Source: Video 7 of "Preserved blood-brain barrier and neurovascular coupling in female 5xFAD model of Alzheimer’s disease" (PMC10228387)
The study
The authors image the barrel cortex of living, anaesthetised adult 5xFAD mice, an amyloid-β model of Alzheimer's disease, and wild-type littermates. They examine the blood-brain barrier and how individual vessels behave when the whisker pad is stimulated electrically.

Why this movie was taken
It is an example of the recordings used to measure vessel diameter. It shows a penetrating arteriole and associated capillaries; the genotype of this animal is not stated. The vessel lumen is labelled with Texas Red 70-kDa dextran injected into the blood (shown in grey), so bright areas are the inside of vessels. Single panel. In the methods, each time point is a stack of 9–14 planes, 2.5 µm apart, projected into one image; recordings have about 40 s baseline, 15 s of stimulation at 2 Hz, then a post-stimulation period. The caption quotes a stimulation label, “STIM 2Hz”. The printed clock runs from 0 to 102.24 s, about 1.4 s per frame. Scale bar 20 µm.

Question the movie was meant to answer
Does the diameter of the arteriole and its associated capillaries change around whisker-pad stimulation, and if so where, when and in which direction?

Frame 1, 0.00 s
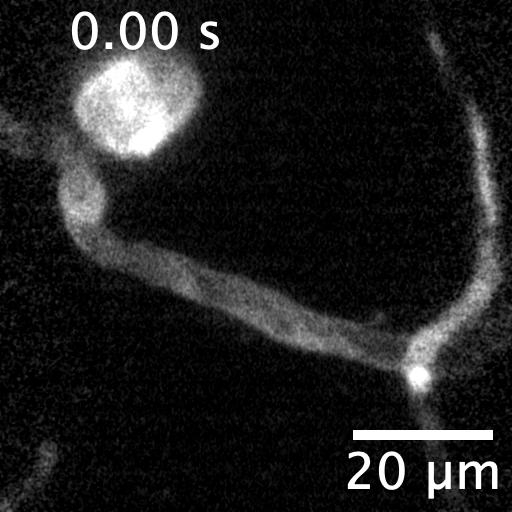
The penetrating arteriole carries blood from the brain surface down into the barrel cortex and feeds capillaries that supply the surrounding neurons. Its lumen, filled with Texas Red dextran, appears nearly end-on as a bright profile roughly 14–18 µm across. A vessel about 6–7 µm wide starts beside it and runs to a junction with thinner capillaries, including one about 4 µm wide and a bright spot where a vessel probably turns along the optical axis. This is probably the first branch off the arteriole, although their connection is not clearly resolved in the projection.

The unlabelled walls set the calibre: in other cortical work, ringed smooth muscle surrounds the arteriole and contractile ensheathing pericytes cover the first branches, with thinner pericytes farther downstream. When whisker input activates neurons, signals from neurons, astrocytes and endothelium normally relax these cells, so the lumen widens and local flow rises. The experiment asks whether the arteriole and capillaries do this, and in what order.

The system is now in its baseline period, before stimulation. Both arteriole and branch are open and filled with plasma dye, and the dark tissue around them shows no obvious leak. A single frame cannot reveal how much tone the walls hold.

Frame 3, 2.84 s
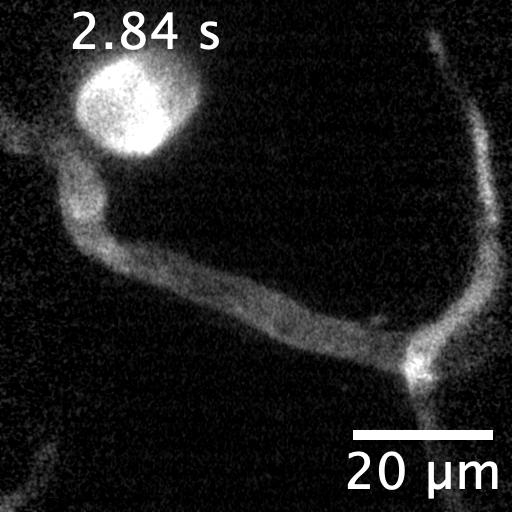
The arteriole and its probable first branch are holding a steady calibre, as expected before the whiskers are stimulated. The arteriole remains about 14–18 µm across and the branch about 6–7 µm, with outline differences no larger than the variation between neighbouring time points. The smooth muscle and pericytes, which are not labelled, are therefore probably keeping a near-constant tone. Three seconds is too short to rule out vasomotion, the slow rhythmic change in diameter that arterioles often show at around 0.1 Hz.

What does vary is the dye signal inside the lumen. The arteriole brightens through its core, the streaks along the branch rearrange, and the compact bright spot at the capillary junction becomes broader and irregular. Red cells exclude the dextran, so passing cells and plasma gaps probably cause some of this, indicating that blood is moving. A slight depth shift between stacks could also contribute, so brightness alone should not be read as dilation.

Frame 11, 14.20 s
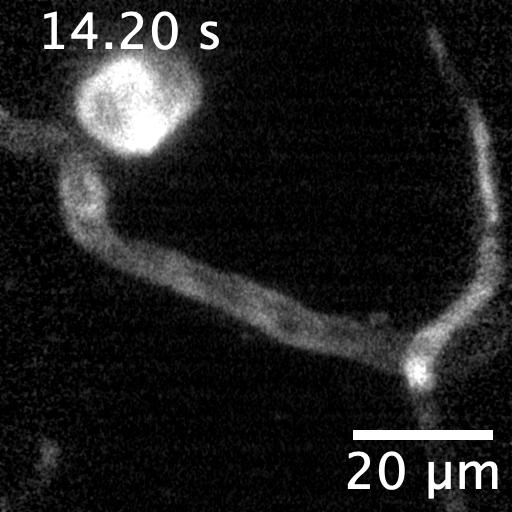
The arteriole and the vessel beside it are still holding resting tone before stimulation. The arteriole's lumen stays about 14 by 18 µm, the neighbouring vessel about 6–7 µm and the thin capillary about 4 µm, with no drift beyond the variation between time points. The record now spans more than one cycle of typical 0.1 Hz vasomotion, and no clear oscillation shows by eye; anaesthesia or low amplitude could hide one.

Blood is probably still flowing. Dark and bright streaks along the 6–7 µm vessel keep rearranging, and a darker patch inside the arteriole leaves a brighter rim. This would fit red cells, which exclude the dextran, travelling centrally with plasma along the wall, though uneven depth sampling could look similar.

A correction on wiring: a fainter vessel now more visible beside the arteriole runs toward the start of the 6–7 µm vessel, so that vessel may join it rather than branch directly from the arteriole.

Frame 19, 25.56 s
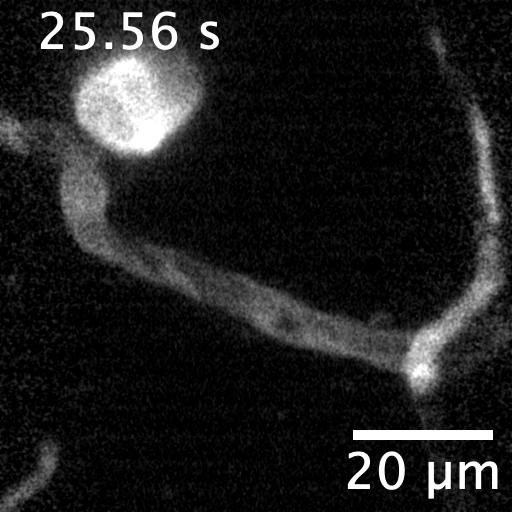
The arteriole and its neighbouring vessels are still at rest, about 15 s before stimulation is due if the baseline lasts the stated 40 s or so. The arteriole's lumen stays near 15 by 18 µm, apart from a shallow dip of about 2%, roughly 0.3 µm, near 20 s that has reversed by 22.72 s. The adjoining vessel stays about 6–7 µm and the thin capillary about 4 µm. Smooth muscle and pericytes, both unseen, are therefore probably holding near-steady tone, with at most a weak spontaneous fluctuation of the kind arterioles show at rest. That sets the standard for a later response: it should exceed about 2% or move all the walls together for several time points.

Blood probably keeps moving: most of the patchy dye pattern in the 6–7 µm vessel is redrawn at each time point, consistent with passing red cells. One round dark spot about 2 µm across does not move. It recurs about 19 µm short of the capillary junction, so it is not a freely passing red cell; an adherent cell or a bulge of the vessel wall could cause it. At this sampling rate, individual cells cannot be followed, so neither speed nor direction can be read. A separate small capillary fades and reappears repeatedly, which could be red-cell passage or slight depth shifts, so it is not evidence of opening and closing.

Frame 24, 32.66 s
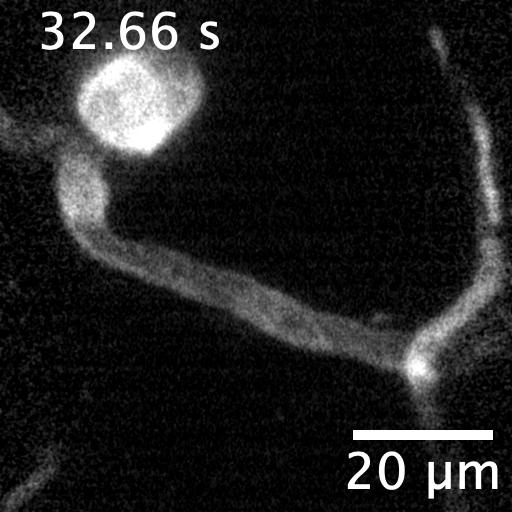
The arteriole and its neighbours are still at resting tone, with about 7 s left if the baseline lasts the stated 40 s. The arteriole's lumen stays near 14 by 18 µm and the thin capillary near 4 µm, so smooth muscle and pericytes have probably not changed their contraction, and no early or spontaneous dilation precedes the stimulus.

The short segment beside the arteriole, where the 6–7 µm vessel begins, brightens and dims between time points and now looks fuller. Its apparent width varies by about half a micrometre without a trend, so this is more likely a changing mix of plasma and red cells, or a slight depth shift, than relaxation of the wall. A thin bright rim along the outer side of the bend beyond it fits a plasma layer against the endothelium, with red cells travelling nearer the centre. This segment could be a contractile site in the first branches, but nothing here shows it acting as one.

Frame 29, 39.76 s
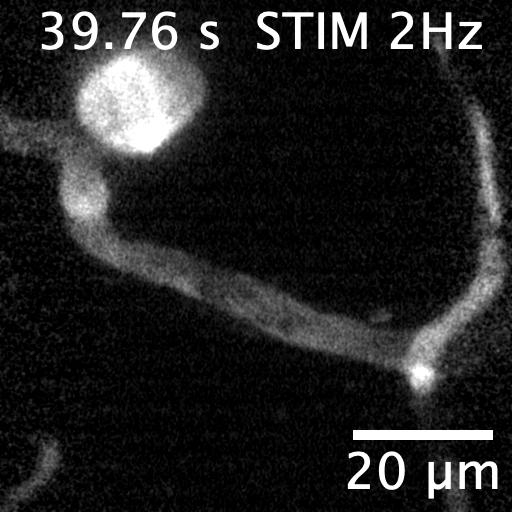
The whisker pad is now being stimulated, but the vessels have not yet visibly responded. The stimulation label first appears at 38.34 s, slightly earlier than the 40 s I had been counting to, so only a few 2 Hz pulses can have been delivered. Each pulse should reach the barrel cortex through brainstem and thalamus within tens of milliseconds, although this movie has no readout of neuronal activity. The arteriole remains about 14 by 18 µm, the adjoining vessel 6–7 µm and the thin capillary about 4 µm, with edges moving no more than they did at rest.

This early silence does not indicate failed neurovascular coupling. In other cortical work, arterioles begin dilating roughly 0.5–2 s after stimulus onset and peak seconds later, because smooth muscle must first receive the signals and lower its calcium.

The faint vessel beside the arteriole now runs continuously into the 6–7 µm vessel, supporting the revised wiring. The brighter patch just beyond their junction probably reflects plasma content or depth, since the lumen has not widened.

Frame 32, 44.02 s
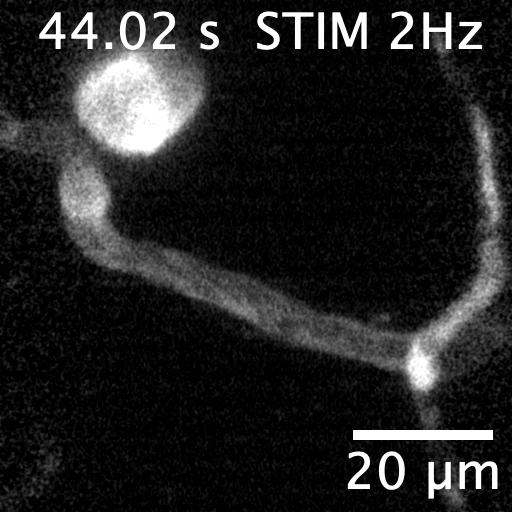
The stimulus has been running for nearly 6 s, and the arteriole may just be starting to dilate. Averaged over several directions its lumen is about 2% wider than its resting mean, roughly 0.4 µm, slightly more than the largest swing seen at rest. A single time point at that size is not yet proof. If real, the smooth muscle is beginning to relax later than usual: in rodents the response generally begins about 1–2 s after neuronal activation (PMC11369082), and anaesthesia makes the arteriole response slower and flatter (PMC8270975). The branching vessels beside it show no clear widening yet, and the short segment next to the arteriole varies within its usual half micrometre. The unstated genotype gives no basis for calling the delay impaired coupling.

The bright spot at the capillary junction has enlarged and a thin vessel beyond it has become visible, while the separate small capillary has faded. Such opposite changes together suggest a slight depth shift, with red-cell passage possibly contributing, rather than capillaries opening and closing.

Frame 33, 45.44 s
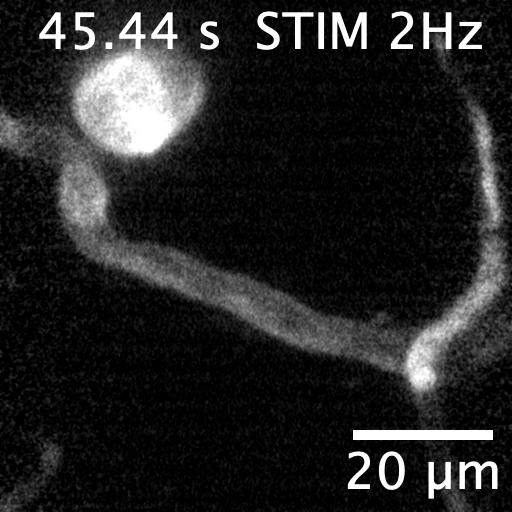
About 7 s into whisker-pad stimulation, the arteriole is dilating. Its lumen is now about 5% wider than at rest, roughly 0.8 µm, and every measured axis in the plane has lengthened, which a sideways shift of the tissue cannot produce. This is several times the resting scatter and continues the small rise of the previous time point. The ringed smooth muscle, unlabelled here, is therefore probably relaxing as it receives dilator signals from the active barrel cortex; in barrel cortex of other mice, smooth-muscle calcium falls a few hundred milliseconds before the arteriole widens (PMC11369082).

The thin capillary just beyond the junction also looks slightly wider, at about its resting maximum or a little above. The adjoining vessel has not clearly changed, and its short first segment is only slightly above its resting mean, within its usual variation. Any spread into the branches is therefore still uncertain.

The small separate capillary has reappeared and the vessel beyond the junction has dimmed, reversing the previous change, so those flickers are more likely small depth shifts or changing red-cell content than capillaries opening or closing.

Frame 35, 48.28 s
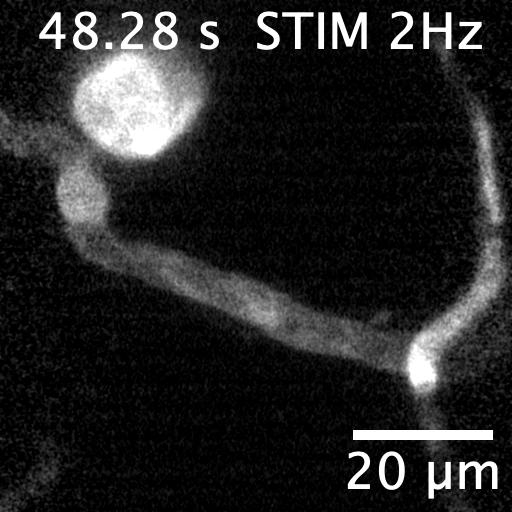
About 10 s into stimulation, the penetrating arteriole is clearly dilated, about 7% wider than at rest, or roughly 1.1 µm. Its walls have moved outward in every measured direction, and the widening has grown from one time point to the next, as expected when the smooth-muscle ring relaxes. In other anaesthetised mice, penetrating arterioles widened by about 8% on average when a single whisker was stimulated (PMC8270975), so this is an ordinary size of response.

The associated capillaries appear to take part, but less certainly. The thin capillary segment next to the junction is about 6–7% wider, some 0.2 µm. The adjoining 6–7 µm vessel is only beginning to widen, by perhaps 2%. The short first segment is about 5–7% above its resting mean, close to its usual swings. Pericytes may be relaxing there, or the vessels may be stretched passively by pressure passed down from the open arteriole; the lumen dye cannot separate these. The capillary also brightens, and its change is so small that a depth shift could contribute.

Arteriole and capillary rise within about one to two time points of each other, too close to say which began first.

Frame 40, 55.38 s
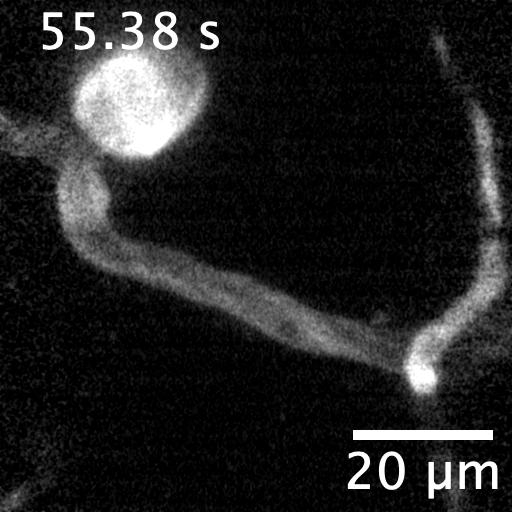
The arteriole reaches its widest late in the stimulus and is still open as the stimulus ends. It peaks at 49.70–51.12 s, about 11–13 s after the label appeared, roughly 9% or 1.5 µm wider than at rest, then holds at about 7–8%. The label is last present at 52.54 s and gone by 53.96 s. Opposite walls have each moved outward by about 0.6 µm, so the vessel has widened and not simply shifted. By Poiseuille's relation, a 9% wider tube would have roughly 30% less resistance, so this arteriole should now admit more blood, although the movie does not measure flow.

The capillaries hold smaller increases: about 3% in the adjoining 6–7 µm vessel and 4–7% in the thin segment beside the junction. The short first segment is about 7% above its resting mean but fluctuates. These fit relaxing pericytes or passive distension by higher downstream pressure. Farther along, the thin capillary shows no more than a slight change near the limit of measurement.

A dark core and brighter rim pass through the first segment intermittently, as expected if red cells are flowing. The dark gap in the thin capillary becomes deeper during these time points, which could be a small depth shift accompanying the dilation.

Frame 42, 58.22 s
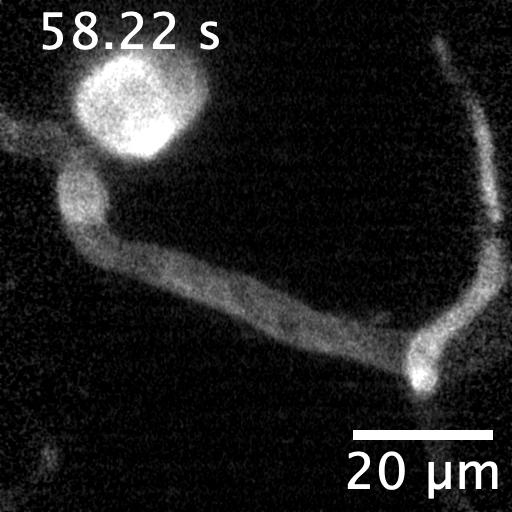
The arteriole has begun to narrow from its peak but is still about 6% wider than at rest, some 5 s after stimulation ended. It went from about 8% at 55.38 s to 7% and then 6%, so the smooth muscle is probably starting to regain tone as the dilator signals fade. An outlasting response is expected because relaxation depends on messengers and smooth-muscle calcium that take seconds to return to rest.

The associated vessels remain slightly wide. The adjoining 6–7 µm vessel is about 3% and the thin capillary beside the junction about 4–6% above their resting widths. The short first segment is also still above its resting mean. Whether this is pericyte relaxation or passive filling behind the open arteriole cannot be told from the lumen alone.

The outer side of the bend just beyond the first segment is dim and narrow after being bright one time point earlier. That edge therefore reports plasma along the wall or sampled depth, so I do not count it as a local dilation. The dye pattern along the vessel is redrawn again, fitting passing red cells.

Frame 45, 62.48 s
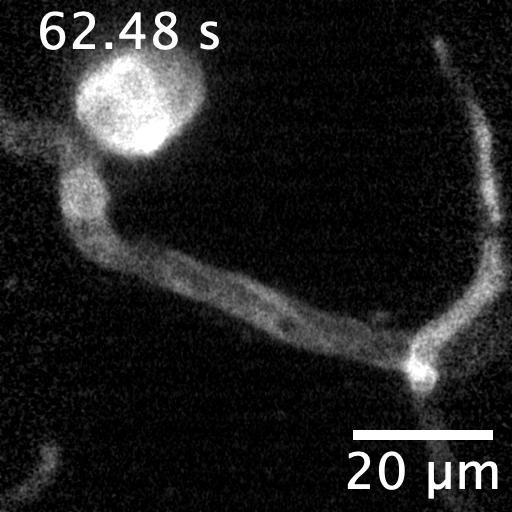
The arteriole is constricting back toward rest, about 8 s or more after stimulation ended. Its lumen was about 5% above resting width at 59.64 s, 4% at 61.06 s and 3% at 62.48 s, so it has lost more than half of its dilation. The smooth muscle is probably contracting again as vasodilator signals fade. This recovery is slower than the rise, which went from the first hint to the peak in about 6 s.

The branches recover more unevenly. The short first segment has narrowed and the thin capillary beside the junction is about 3–4% above rest. The adjoining 6–7 µm vessel still keeps its small widening of 3–4%. If that difference is real, its contractile cells or its filling pressure are returning later than the arteriole, although such changes are near the limit of measurement.

Blood content continues to change: the separate small capillary reappears over a longer stretch, the bright junction spot changes shape, and streaks in the adjoining vessel are redrawn. Red-cell passage and slight depth shifts could both do this.

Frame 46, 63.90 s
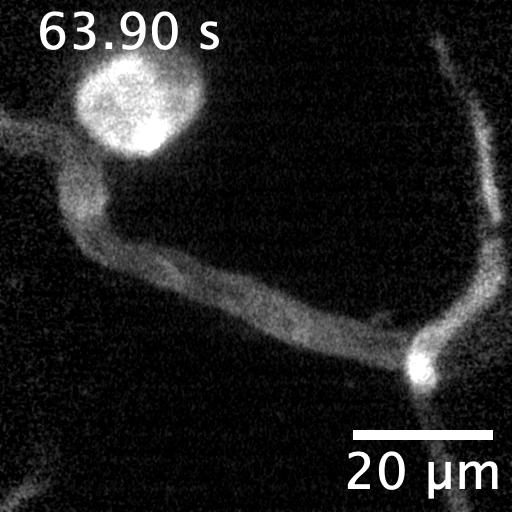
The arteriole is still slightly dilated, about 3% above its resting width, about 10 s after stimulation ended. It has paused near the value of the previous time point, so recovery is slow and not perfectly smooth, as expected when a small remaining change meets ordinary scatter. Smooth muscle has probably regained most of its tone. The short first segment varies by about half a micrometre without a clear direction.

The associated capillaries are close behind: the thin segment beside the junction is about 2–4% above rest and the adjoining 6–7 µm vessel about 3–4%, with no new delayed dilation.

Blood content has also changed. The bright oval patch in the first segment has spread and dimmed, and the fainter vessel upstream now blends into it without a break, again supporting their connection. A fresh bright streak lies past the bend, as expected if plasma and red cells are being redistributed by flow.

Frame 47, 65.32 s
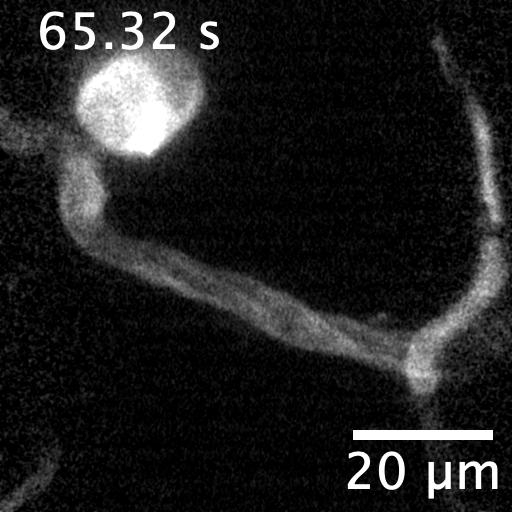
The arteriole is nearly back to rest, about 3% above its resting width some 12 s after stimulation ended. The remaining widening is only a little above the resting scatter, and the short first segment is back at its resting width, so smooth muscle and any pericytes that relaxed have probably recovered most of their tone. No late second dilation has appeared.

Blood content also changed. Along the 6–7 µm vessel, a brighter lane now runs beside a darker one and reaches the junction against one wall. This fits plasma travelling next to a stream of red cells, and an uneven split like this can send different haematocrits into daughter capillaries, although that cannot be measured here.

The junction spot has lost much of its brightness without the lumen there narrowing, the capillary beyond it has dimmed, and the separate small capillary is visible over a longer stretch. Together these favour a small depth shift, with red-cell passage possibly contributing, over capillary constriction. The dimmer join with the upstream vessel likewise need not mean closure.

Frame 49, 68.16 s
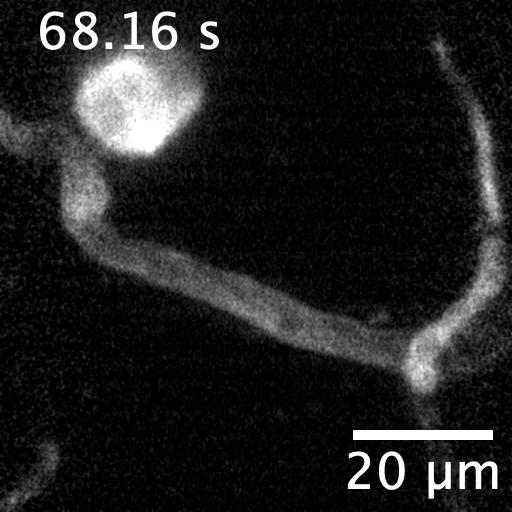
The arteriole has returned to the resting range about 15 s after stimulation ended. At 66.74 and 68.16 s its lumen is only about 1% above its earlier mean, no more than the swings seen before the stimulus, so the smooth muscle has probably recovered its tone. The short first segment is also at its resting width, and the adjoining vessel and thin capillary keep at most a 1–2% residue.

The arteriole's upper right shoulder has dimmed and its outline looks notched there. This shoulder had brightened during the dilation and is now back near its pre-stimulus brightness, which fits the end of the dilation better than a local constriction. Uneven dye content or depth sampling could add to it.

Blood content keeps changing: the two lanes in the 6–7 µm vessel have given way to a more even dye pattern, probably as red cells and plasma pass. The junction spot flared at 66.74 s and then dimmed again while the neighbouring capillary changed little, so its brightness says little about capillary tone.

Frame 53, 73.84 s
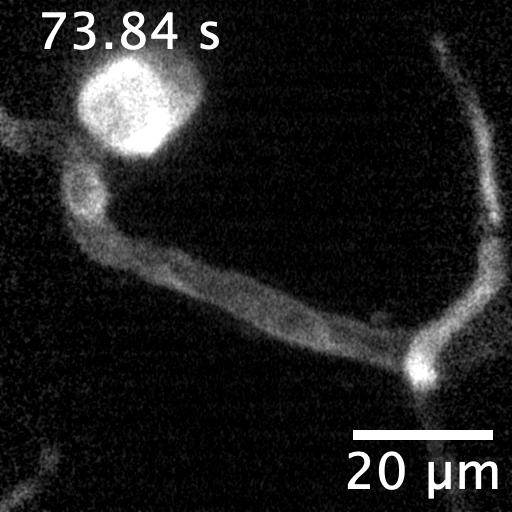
The arteriole and its neighbouring vessels are at resting calibre about 20 s after stimulation ended. From 69.58 to 73.84 s the arteriole stays within about 1% of its earlier mean, and the adjoining vessel, thin capillary and short first segment are also within their resting scatter. The dilation is therefore fully reversed, and no undershoot beyond spontaneous variation is evident yet. In other anaesthetised mice, first-branch sphincters constrict below baseline about 20–30 s after such stimulation (PMC6971292), so one could still follow.

The arteriole's upper right shoulder looks dimmer than the main lumen but is no dimmer than it was before the stimulus, so it is a shallowly sampled part of the vessel or a bend, and not a site of constriction.

Flow probably continues in the adjoining vessel. A bright rim follows the outer bend at 72.42 s, then a dark core ringed by dye appears in the first segment, fitting red cells travelling centrally with plasma along the wall.

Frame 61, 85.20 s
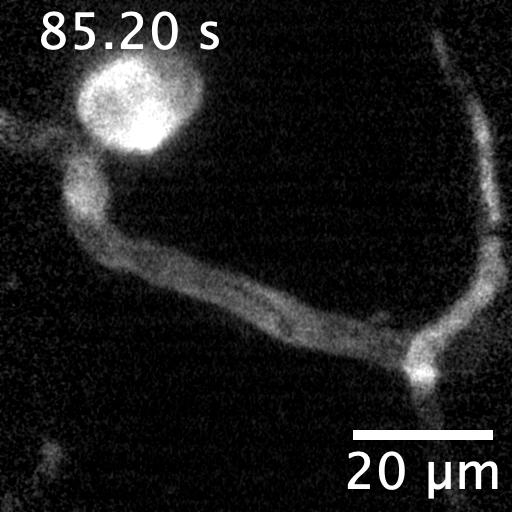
The arteriole and its neighbours still hold resting calibre about 31 s after stimulation ended, so smooth muscle and pericyte tone has probably stayed steady, without a delayed response. The arteriole's width remains within about 1% of its resting mean; the short first segment is at or a little below its resting width at most time points, within its scatter. The upper right shoulder of the arteriole was brighter for a few time points near 75–78 s and has dimmed again while its outer edge stayed put, so dye content or depth, not constriction, sets its brightness.

Blood content changed instead. The first segment kept a dark core and brighter rim until 78.10 s, filled with dye at 79.52 s, darkened again, then refilled, probably as the mix of red cells and plasma varied.

The thin capillary has a narrow dark gap that has kept the same place since the start of the recording, although its depth varies. A local narrowing, an adherent cell or a bend between sampled depths could cause it; a freely passing cell could not stay so long. Dye on both sides does not prove flow through it. The junction spot has shrunk while the capillary beyond it shows more clearly, again favouring a depth shift.

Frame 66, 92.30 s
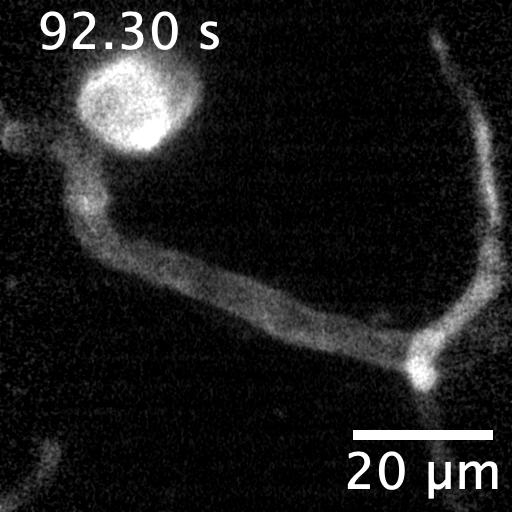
The arteriole has become slightly narrower than at rest about 39 s after stimulation ended. Its lumen has drifted from about 1–2% to nearly 3% below the resting mean between 86.62 and 92.30 s, roughly 0.4 µm, and the short first segment and the thin capillary beside the junction are also about 4% below their resting widths. This could be a small post-stimulus undershoot, with smooth muscle and pericytes overshooting in tone; in other anaesthetised mice the undershoot comes somewhat earlier, 20–30 s after stimulation (PMC6971292). It is not much larger than the spontaneous dip near 20 s, although it lasts longer, so slow spontaneous tone change or a depth shift is equally possible.

Changing dye content fits continuing flow. The first segment had a dark core and bright rim at 86.62 s, then partly refilled. A bright streak lay along one wall past the bend at 88.04 s and was gone 1.4 s later, as expected if a plasma layer was displaced by red cells.

The thin capillary's gap is less distinct now, but it is only back near the contrast it had before the stimulus and has not moved. That argues for a standing feature whose depth changes with sampling, and gives no reason to infer that a lodged cell has left.

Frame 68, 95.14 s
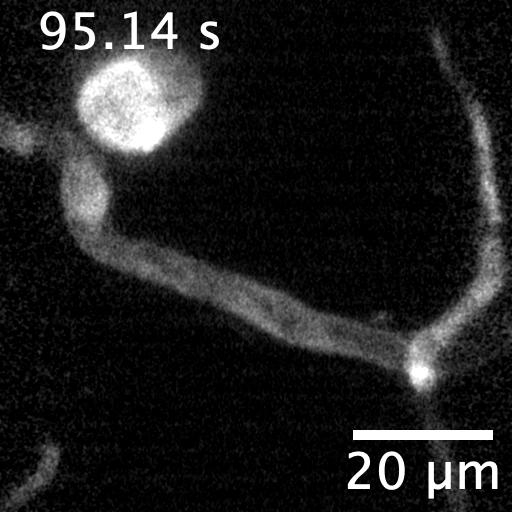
The arteriole is still about 2% narrower than at rest about 42 s after stimulation ended, though no longer narrowing, so the slight rise in tone that I suspected has levelled off. The first segment of the adjoining vessel has meanwhile widened again by about half a micrometre, filling with dye, and is back near its resting width. The outer wall moved more than the inner one, so recovering pericyte tone, fuller dye filling or a depth shift could each explain it. This segment swings this much without a stimulus, so its width alone is weak evidence of coupling, unlike the larger and all-round change in the arteriole.

Blood is probably still flowing: a bright oblique streak past the bend at 93.72 s is gone by 95.14 s, consistent with plasma moving between red cells. The thin capillary's dark gap is in the same place with about its pre-stimulus contrast. A bend between sampled depths or a fixed narrowing fits this persistence better than a passing cell.

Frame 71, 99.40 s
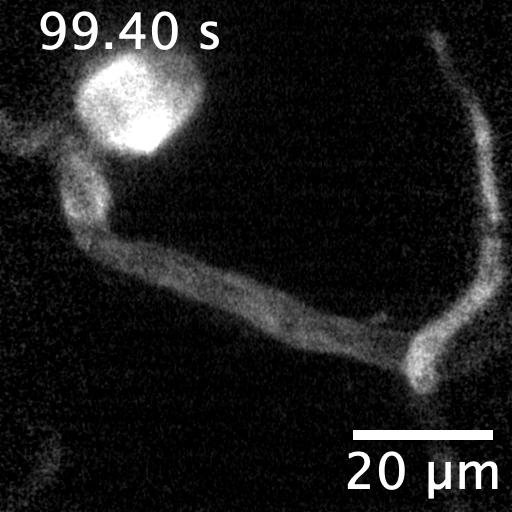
The arteriole has recovered to its resting range, about 46 s after the stimulus ended: it is within about 1% of its earlier mean from 96.56 s and at that mean now. The slow dip that began near 87 s is therefore over, which fits a mild undershoot or one cycle of spontaneous tone change.

The first segment of the adjoining vessel is again nearly as wide as it was around stimulation, about 3–5% above its resting mean, while the rest of that vessel stays at its resting width. Because this occurs without a stimulus and without arteriole dilation, this segment's width is a poor marker of the whisker response. Slow local tone, dye filling or tissue drift could explain it. It was filled with dye until 97.98 s and now has a dark core with a bright rim, so its width did not simply follow its brightness. The pattern fits red cells returning to the centre of flow.

The junction spot has lost its peak while the capillary end there looks broader, and the separate small capillary has nearly faded; together these favour a depth shift over capillary dilation or closure. The thin capillary's dark gap remains in place, again arguing against a passing cell.

